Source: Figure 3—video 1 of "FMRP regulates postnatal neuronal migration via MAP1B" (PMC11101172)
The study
The authors ask whether FMRP, the RNA-binding protein missing in fragile X syndrome, has a role in the migration of postnatal neurons. They film neurons in the mouse rostral migratory stream (RMS), the route from the ventricular/subventricular zone to the olfactory bulb.

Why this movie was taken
To follow migrating neurons together with their centrosomes in Fmr1-null mice, which lack FMRP. Pups were co-electroporated at postnatal day 2 with GFP (fills a subset of neurons, shown green) and centrin-RFP (marks the centrosome, shown red). Sagittal acute brain slices, 250 µm thick, were cut at P6 to P10 and imaged at 32°C by confocal or two-photon microscopy. The methods give one image every 3 min for 2–3 h; the printed clock runs from 0 to 177 min. Single panel; scale bar 50 µm. A white arrow is drawn in the first frame; its meaning is not stated. No control is mentioned in the caption.

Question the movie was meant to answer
How do the cell bodies and centrosomes of Fmr1-null neurons behave over time in the RMS?

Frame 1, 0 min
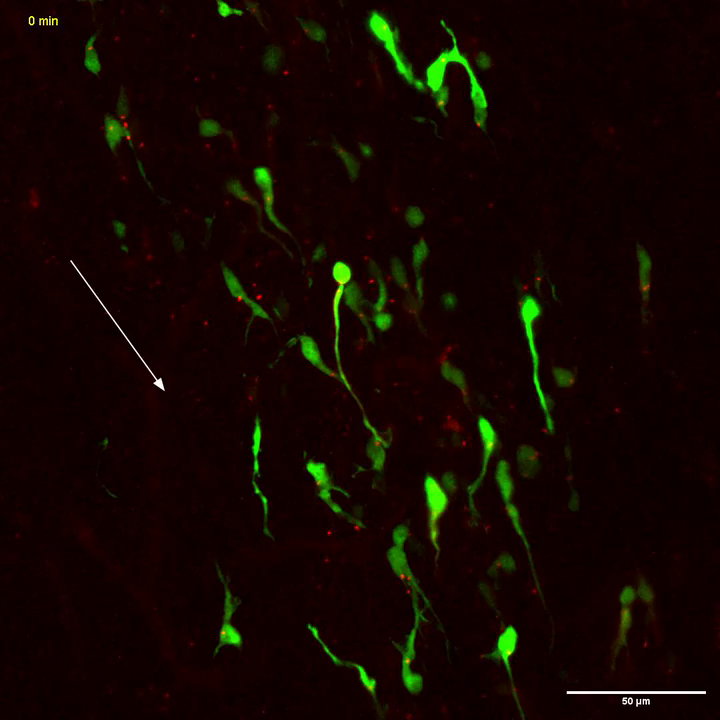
These are newborn neurons travelling through the rostral migratory stream from the ventricular/subventricular zone toward the olfactory bulb, where, as known from other work, they mostly become interneurons. Such neurons move in steps: the leading process extends and explores, a swelling forms ahead of the nucleus and the centrosome enters it, then microtubule pulling and actomyosin contraction at the rear bring the nucleus forward (nucleokinesis), followed by a pause. FMRP binds mRNAs and regulates their transport and translation, so its loss could disturb local supply of cytoskeletal proteins. The movie can test whether Fmr1-null neurons still advance their centrosomes and whether their nuclei follow.

At the start, these neurons are already polarized. GFP fills compact cell bodies, many with one dominant leading process running roughly along the arrow, which probably marks the migration direction; one process reaches about 60 µm. A few neurons have forked processes or point the opposite way, so alignment is not uniform. In several cells, centrin-RFP places the centrosome at the front of the cell body or in the proximal leading process, a position compatible with preparing for nucleokinesis. Other centrin spots lie outside clearly GFP-filled cells and cannot be assigned. One frame cannot distinguish moving from paused neurons, and without a control no feature can be attributed to FMRP loss.

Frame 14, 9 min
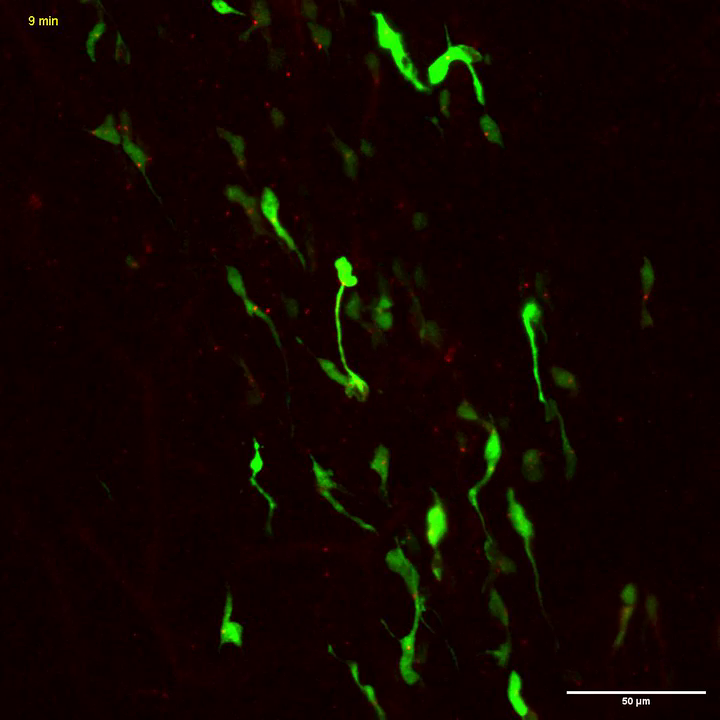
These Fmr1-null neurons can still move their nuclei: over these 9 min several advance along the arrow, in separate jumps and not in step. In one neuron, the cell body starts behind a swelling that holds the centrosome, then jumps about 10 µm into that position between 6 and 9 min, as expected for nucleokinesis, probably driven by microtubule pulling and rear actomyosin contraction. Not every neuron follows the arrow. One at the downstream end of the field is polarized the other way: its centrosome lies upstream of its body at 0 min, in the base of a process that points back up the stream, and its body moves about 6 µm toward it by 9 min.

Other neurons are remodelling without moving. One neuron's fork gives way to a long leading process while centrin-RFP appears a few micrometres farther ahead of a nearly stationary body, so its centrosome has probably moved before the nucleus. The neuron with the longest process withdraws its tip by roughly 15–20 µm after 3 min while its body stays put and becomes lobed, suggesting lost anchorage or cell stress. Without a control, none of these behaviours can be tied to FMRP loss.

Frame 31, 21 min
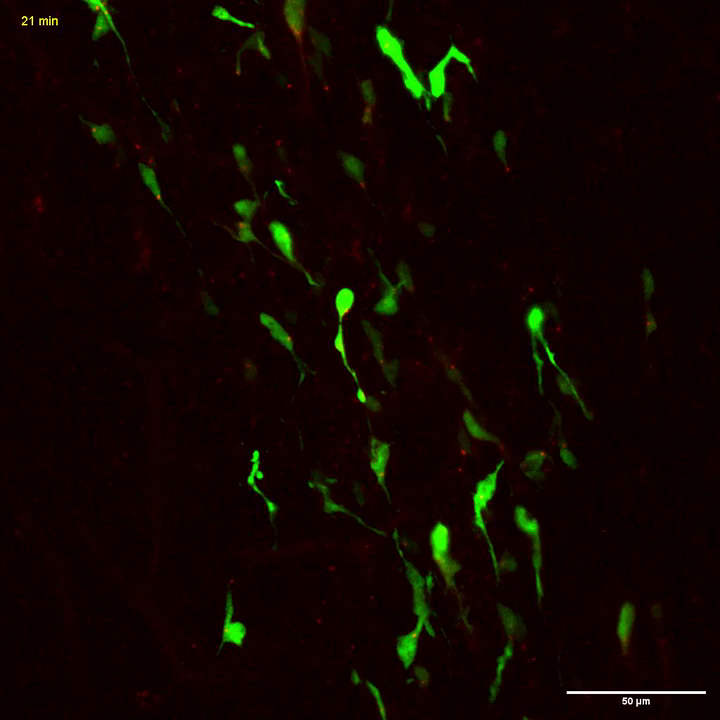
These Fmr1-null neurons complete the centrosome-first, nucleus-second sequence. The neuron whose centrosome sat in a swelling about 10 µm ahead of the nucleus at 9 min brings its body into that swelling by 12 min. It then keeps advancing with centrin-RFP at the front, covering roughly 20 µm overall, so loss of FMRP does not abolish centrosome-nucleus coupling. In the upper-left pair, one body moves about 10 µm ahead while its partner lags, again showing unsynchronized steps.

The lobed neuron was not failing, as I had suggested: it becomes smooth and teardrop-shaped, then moves about 10 µm with its centrosome at the base of the leading process, fastest in the last 3 min. Its lobes may have been transient cortical deformation.

Another neuron now has a forked leading process while its body barely moves, probably exploring two paths. A small beaded neuron breaks into several swellings, possibly degenerating. How efficient these movements are still cannot be judged without controls.

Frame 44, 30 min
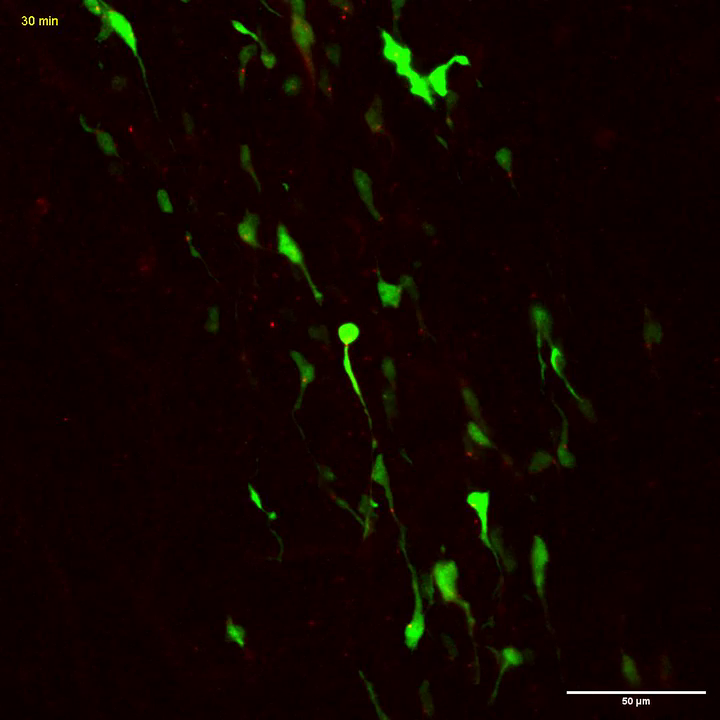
These Fmr1-null neurons keep migrating by repeated local cycles, with steps of differing size. In the bright neuron with the round body, the nucleus-bearing end advances about 11 µm and slows over successive 3-min intervals. Centrin-RFP stays at the base of the leading process while the swelling ahead shifts forward and the process lengthens, probably preparing the next step. A dimmer neuron exchanges its forked tip for one long process and advances about 15 µm with its centrosome in front. A third appears to place its centrosome about 16 µm ahead of its body, though their connection is barely visible.

Another neuron withdraws its trailing process and rounds its rear while hardly advancing, consistent with actomyosin contraction at the back. In the forked neuron, GFP-filled cytoplasm shifts into the longer branch, perhaps selecting that route, although overlapping cells could mimic this. The small beaded neuron briefly regains a spindle shape, which weakens my suggestion of degeneration.

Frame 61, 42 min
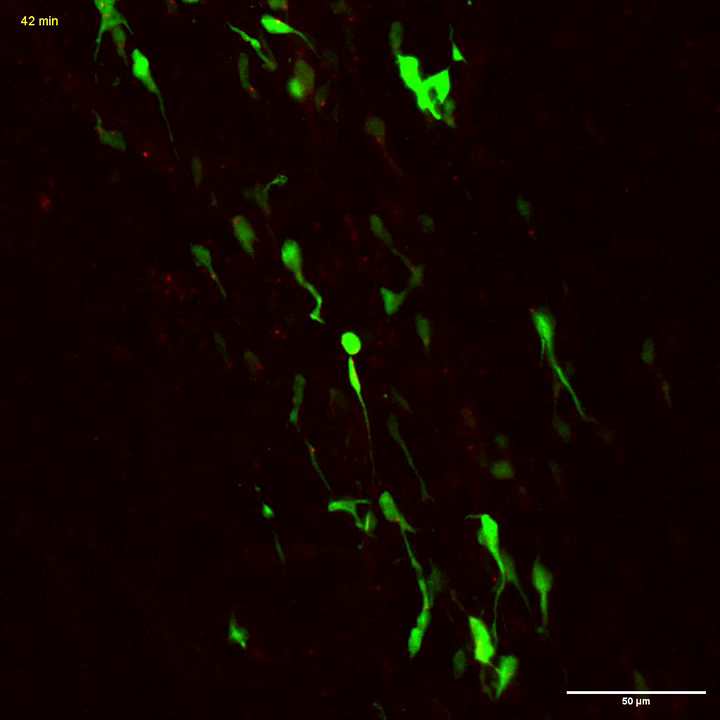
These Fmr1-null neurons finish several of the cycles they had set up. The centrosome seen about 16 µm ahead of a barely connected body did belong to that cell: the body jumps roughly 8–10 µm toward it within 3 min, then advances more slowly. In another neuron, centrin-RFP shifts only about 3 µm while the body advances about 12 µm, narrowing the gap from 15 to 6 µm, as expected if the nucleus is drawn toward a centrosome held in place. A large neuron travels about 25 µm, fastest between 33 and 39 min.

Two neurons have centrosomes on the upstream side. The neuron that has faced upstream from the start, its body now about 17 µm nearer the upstream end than at 0 min, moves its centrosome about 9 µm farther up its process while its body stays put, which looks like preparation for another upstream step. A dim neuron beside a bright one had been moving downstream. Now it withdraws its downstream process by 42 min while its centrosome crosses to the upstream edge of a nearly still body, so it may be changing direction.

The round-bodied neuron nearly stalls behind a thin neck despite its forward swelling, so a swelling does not guarantee prompt nuclear movement. The small beaded neuron shrinks and its process looks broken, making degeneration plausible again.

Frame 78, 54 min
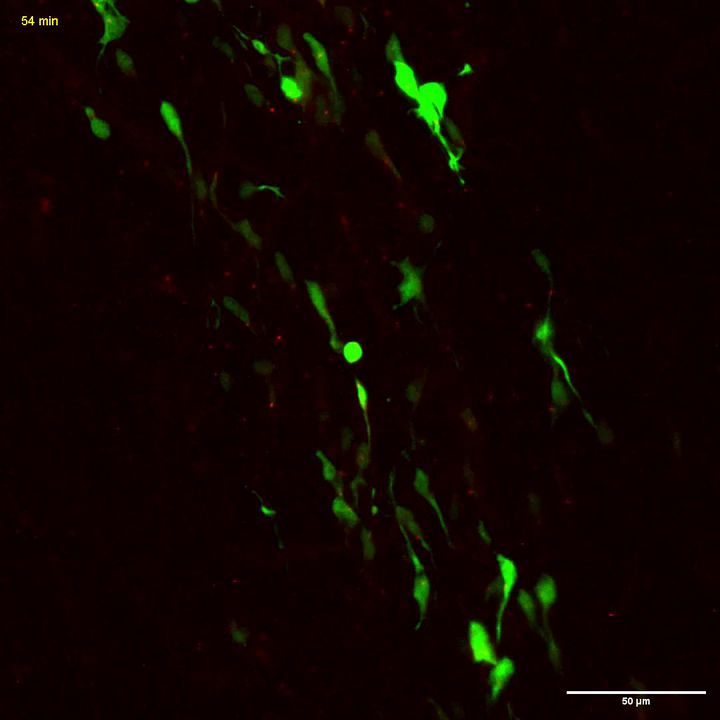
One Fmr1-null neuron now reverses its polarity, and its centrosome goes first. In the dim neuron whose centrosome had crossed to the upstream side, a new process grows upstream from 45 min and centrin-RFP travels about 17 µm into it by 54 min, while the body stays behind. In cortical interneurons too, a process formed at the cell body can receive the centrosome and then the nucleus, reversing migration (PMC10695954). The neuron that has faced upstream since the start simply takes its next step: its body moves about 16 µm upstream, mostly by 48 min, toward the centrosome that had gone ahead.

Forward cycles continue. A centrosome about 18 µm ahead of its nucleus is met within 3 min by the body, which then slows as centrin-RFP reappears ahead. A central neuron squeezes its body into the leading process, becoming elongated and lobed before advancing about 17 µm overall, probably through nuclear deformation.

The round-bodied neuron fails to follow its swelling. Its body advances only about 3 µm and rounds up while the gap widens and the process thins and beads. Nucleus and leading process may be uncoupled, or the cell may be degenerating; a very thin bridge could be undetected. Without a control, reversals and stalls cannot be attributed to FMRP loss.

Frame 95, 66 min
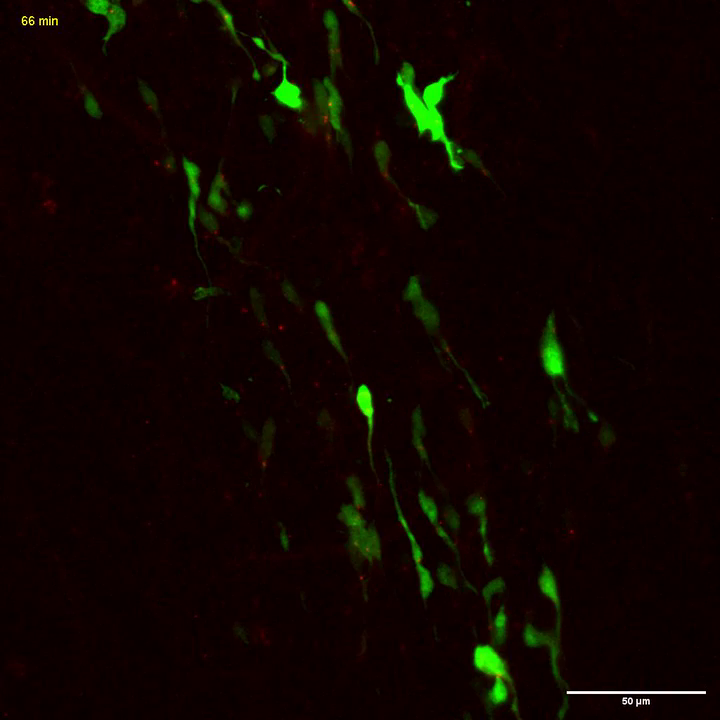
The round-bodied Fmr1-null neuron completes its delayed nucleokinesis, correcting my suggestion that it was uncoupled or degenerating. Its body barely moves until 60 min while the forward swelling shifts slightly ahead. The body then jumps about 11 µm into the swelling by 63 min and slows as a teardrop behind an intact leading process. The neck was probably a thin but working link, and stored tension or rear contraction may have released the nucleus.

The dim neuron completes its reversal: its body follows the centrosome about 16 µm upstream, mostly between 54 and 60 min, and then slows. The other upstream-facing neuron pauses, but its centrosome advances about 9 µm up the process and its short downstream process withdraws, so it is preparing another step. Upstream of them, a bright neuron moves about 16 µm downstream by 60 min, pauses, then elongates into its leading process.

The star shape in the centre is probably two overlapping neurons rather than one unpolarized cell. One had slid in from upstream against the other before 54 min. The outline now lengthens into two lobes by 66 min, while a long downstream process appears with centrin-RFP in it. Pauses can therefore be temporary without FMRP, but whether their duration is abnormal cannot be judged.

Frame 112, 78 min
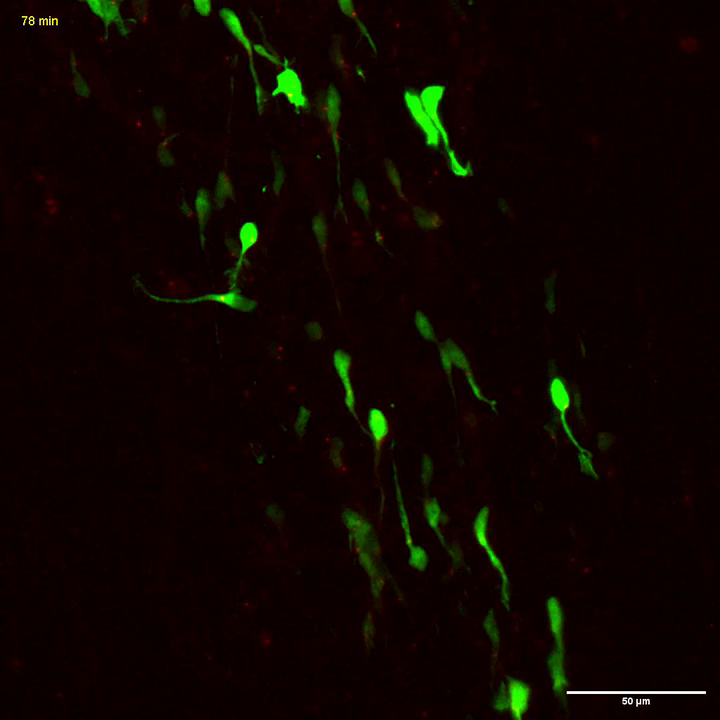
One Fmr1-null neuron is now moving across the stream instead of along it. It sends out a sideways process with a growth cone, seen from 66 min, and its dim body follows, probably by about 20 µm between 69 and 78 min, with centrin-RFP at its front by 78 min. A separate round neuron beside it advances about 9 µm behind a filopodia-rich growth cone. That growth cone reaches the horizontal neuron by 78 min, so the two bright cells now look joined, but the horizontal neuron already had its own body before they touched.

The upstream-travelling neuron jumps another 8–9 µm by 69 min, then pauses rounded with centrin-RFP at the base of its upstream process. By 78 min the centrosome has again moved ahead of the body, so this neuron uses the ordinary cycle against the main flow.

At the side of the stream, a forked neuron settles on one process ending in a broad growth cone while its body advances by about 13 µm. Another advances about 18 µm and by 78 min builds a centrosome-containing swelling roughly 12 µm ahead. The bright round-bodied neuron creeps about 10 µm without such a swelling, so its movement need not always be abrupt.

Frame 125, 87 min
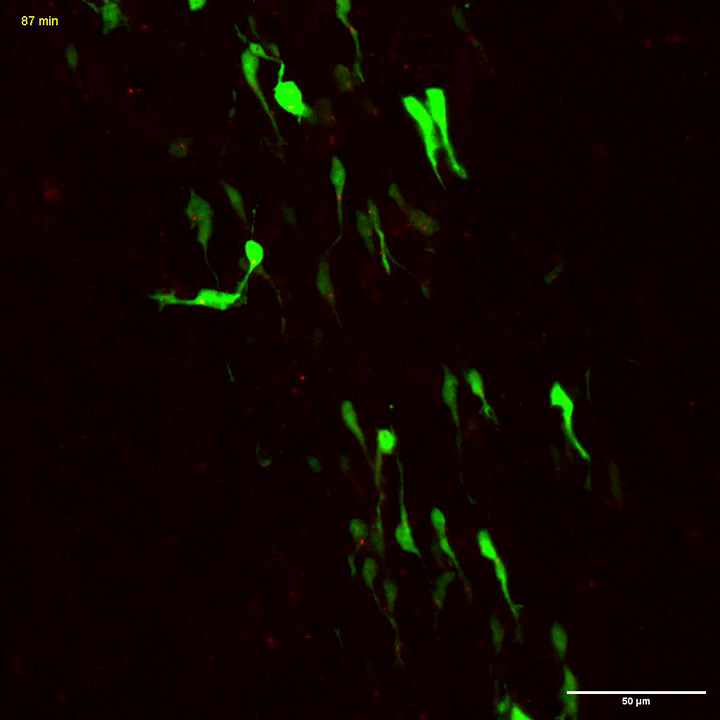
Two touching Fmr1-null neurons keep separate centrosomes. The round body shows its own centrin-RFP spot at the base of its process, while a second spot stays in the horizontal cell. That horizontal neuron carries out its own cycle: its dim rear fills the centrosome-containing region by 81–84 min, and its leading process then shortens and ends in a broad tip, probably because the growth cone is retracting or remodelling.

The upstream-travelling neuron repeats its cycle against the main flow. Its body stays put until 84 min, when centrin-RFP lies in a swelling about 10 µm upstream; by 87 min the body has moved about 8 µm toward it. The order of events is the same as in neurons moving downstream, so in this Fmr1-null cell the direction of travel appears to follow the side on which the centrosome sits.

In the centre, an apparent fork separates into two neurons, one advancing about 20 µm. One of the bright paired neurons extends a tapered process about 15 µm while its body hardly moves, so exploration again proceeds without nuclear movement.

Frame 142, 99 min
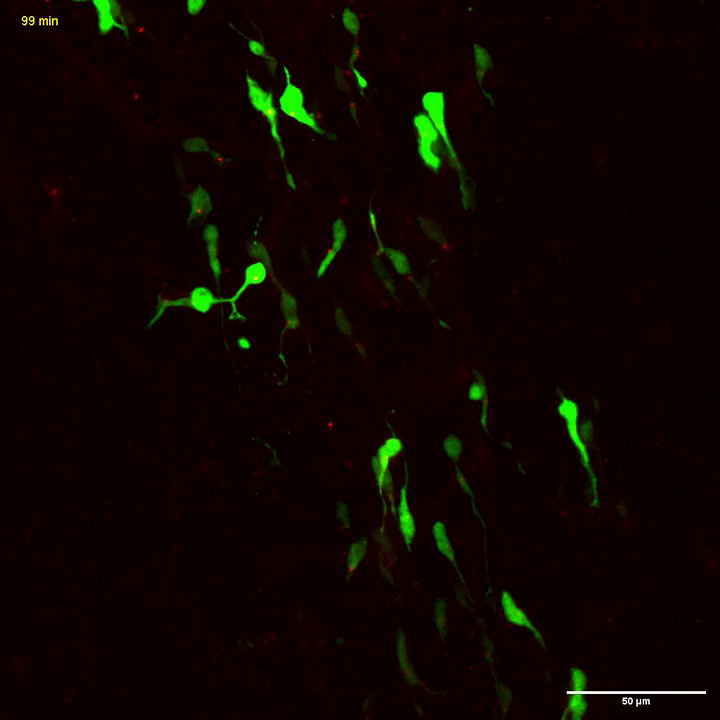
One Fmr1-null neuron shows a clear centrosome-first cycle. By 90 min its centrin-RFP spot advances about 9 µm while the body moves about 4 µm, widening the gap from about 8 to 13 µm. The body then closes it to about 6 µm, mostly between 90 and 96 min, advancing about 21 µm overall. The leading tip stays nearly fixed, so the process shortens as the body enters it, probably while its tip remains anchored.

The touching neurons now look more distinct. The round body's process sprouts a downstream branch ending in a small growth cone, while the horizontal neuron rounds up with only a thin rear connection.

In the bright pair, one neuron withdraws its new process and its body shifts forward, while the other extends by about 11 µm with its body still. The upstream-travelling neuron edges only about 5 µm farther after its 87 min step, and a downstream neuron jumps about 12 µm, nearly stops, then resumes. Whether this stop-and-go rhythm is altered still needs a control.

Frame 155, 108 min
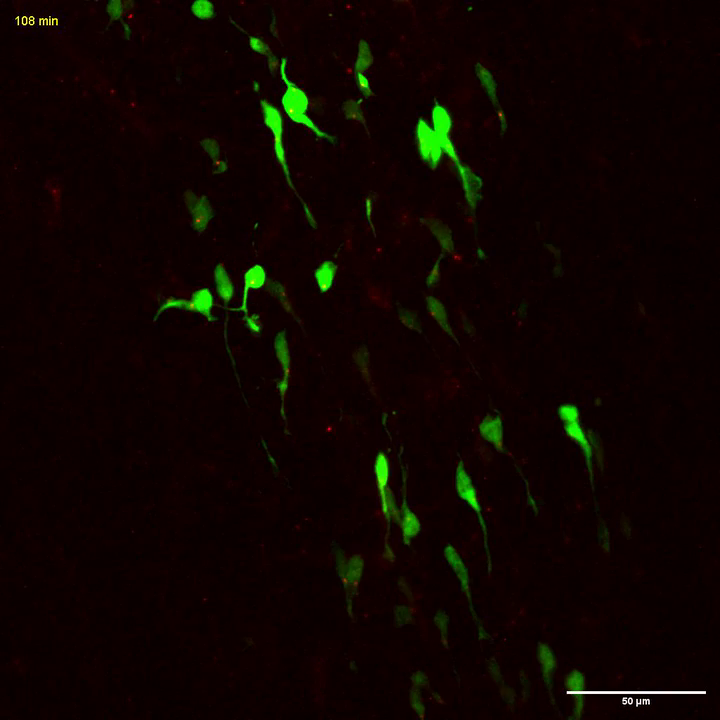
Several Fmr1-null neurons now pull their nuclei forward, but they treat the leading process differently. One elongated central neuron brings its body about 15 µm to the tip of its short process, almost all by 102 min. It then sits compact with centrin-RFP inside and no clear leading process, so it probably must build a new one before its next step. At the edge of the stream, a neuron advances about 14 µm while the tip of its very long, thin process barely moves, consistent with distal anchorage.

A forked neuron loses one branch by 102 min. Its body then follows the surviving branch for about 15 µm, and by 108 min centrin-RFP lies in a swelling ahead, so route choice precedes nuclear movement here.

The round body beside the horizontal neuron stays put while its branch's growth cone expands into loops by 105 min, then condenses. Active protrusion therefore does not ensure nuclear advance, though how often this happens without FMRP loss cannot be judged here.

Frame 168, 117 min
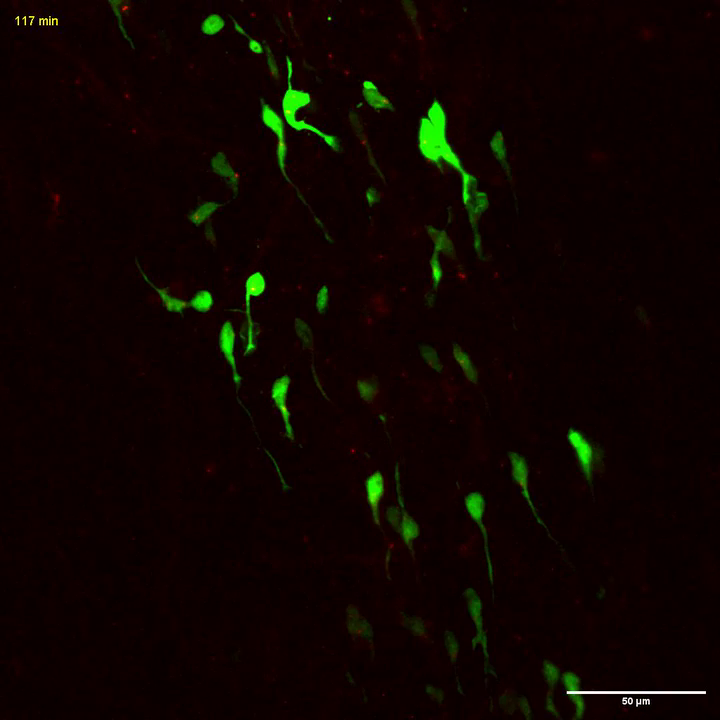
One Fmr1-null neuron keeps drawing its nucleus toward a distant, nearly fixed tip. The neuron beside the round body advances in each 3-min interval, by about 6, 6 and 8 µm, first elongating beneath the round cell's process and then compacting. The tip of its long process gains only about 6 µm over the whole interval, consistent with the nucleus being pulled toward an anchored process. In a downstream neuron, by contrast, body and tip both advance by about 17–23 µm, with the body moving almost entirely after 111 min.

The round body beside the horizontal neuron spreads its growth cone into a fork, then by 117 min keeps one straight downstream process while its side branch fades. Its body and centrosome hardly move, so route choice again precedes nuclear advance. The horizontal neuron redirects its process and builds a swelling about 11 µm ahead of its stationary body, probably preparing nucleokinesis.

The compact central neuron shifts about 8 µm after 114 min without a visible new leading process, weakening my prediction that it must first build one; a process outside the focal plane remains possible.

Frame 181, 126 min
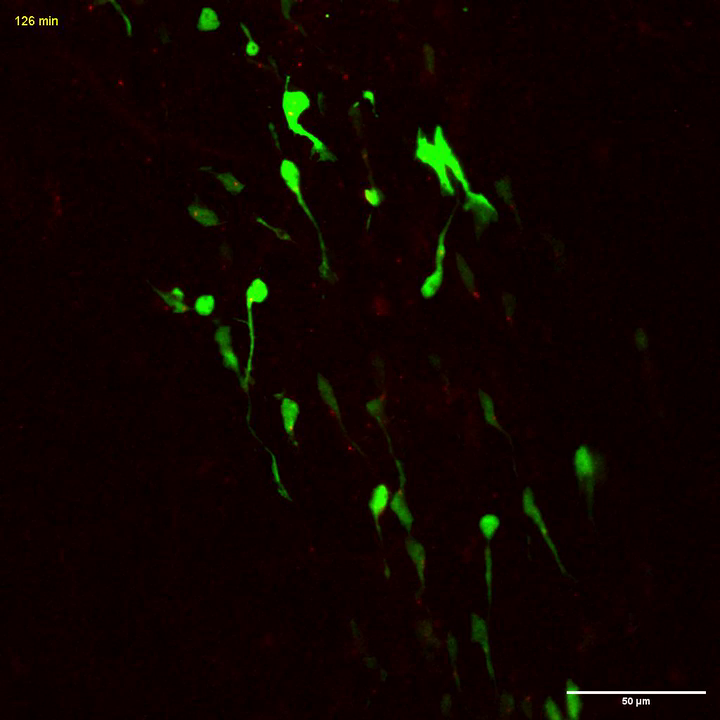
One Fmr1-null neuron now passes its nucleus through a narrow space: next to the bent bright neuron, a body behind a swelling stretches into it by 120–123 min, then by 126 min compacts into a teardrop about 21 µm ahead of its start, leaving a thin trail. The elongation suggests the nucleus deforms as it is pulled and pushed forward. A dimmer central neuron moves similarly far, but its process tip advances with it.

The round body beside the horizontal neuron backs its route choice with growth. Its process kinks, then straightens and lengthens about 13 µm, while its body and centrosome barely move.

The upstream-travelling neuron prepares another step. A dim neuron heading downstream overlaps it at 120–123 min and has probably passed it by 126 min. Its centrin-RFP then lies about 10 µm farther up its process than at 117 min, with the body following part of the way.

The horizontal neuron has not followed its swelling. Its process shortens and its link looks thin, so the predicted nucleokinesis is delayed or abandoned. Without a control, neither outcome can be tied to FMRP loss.

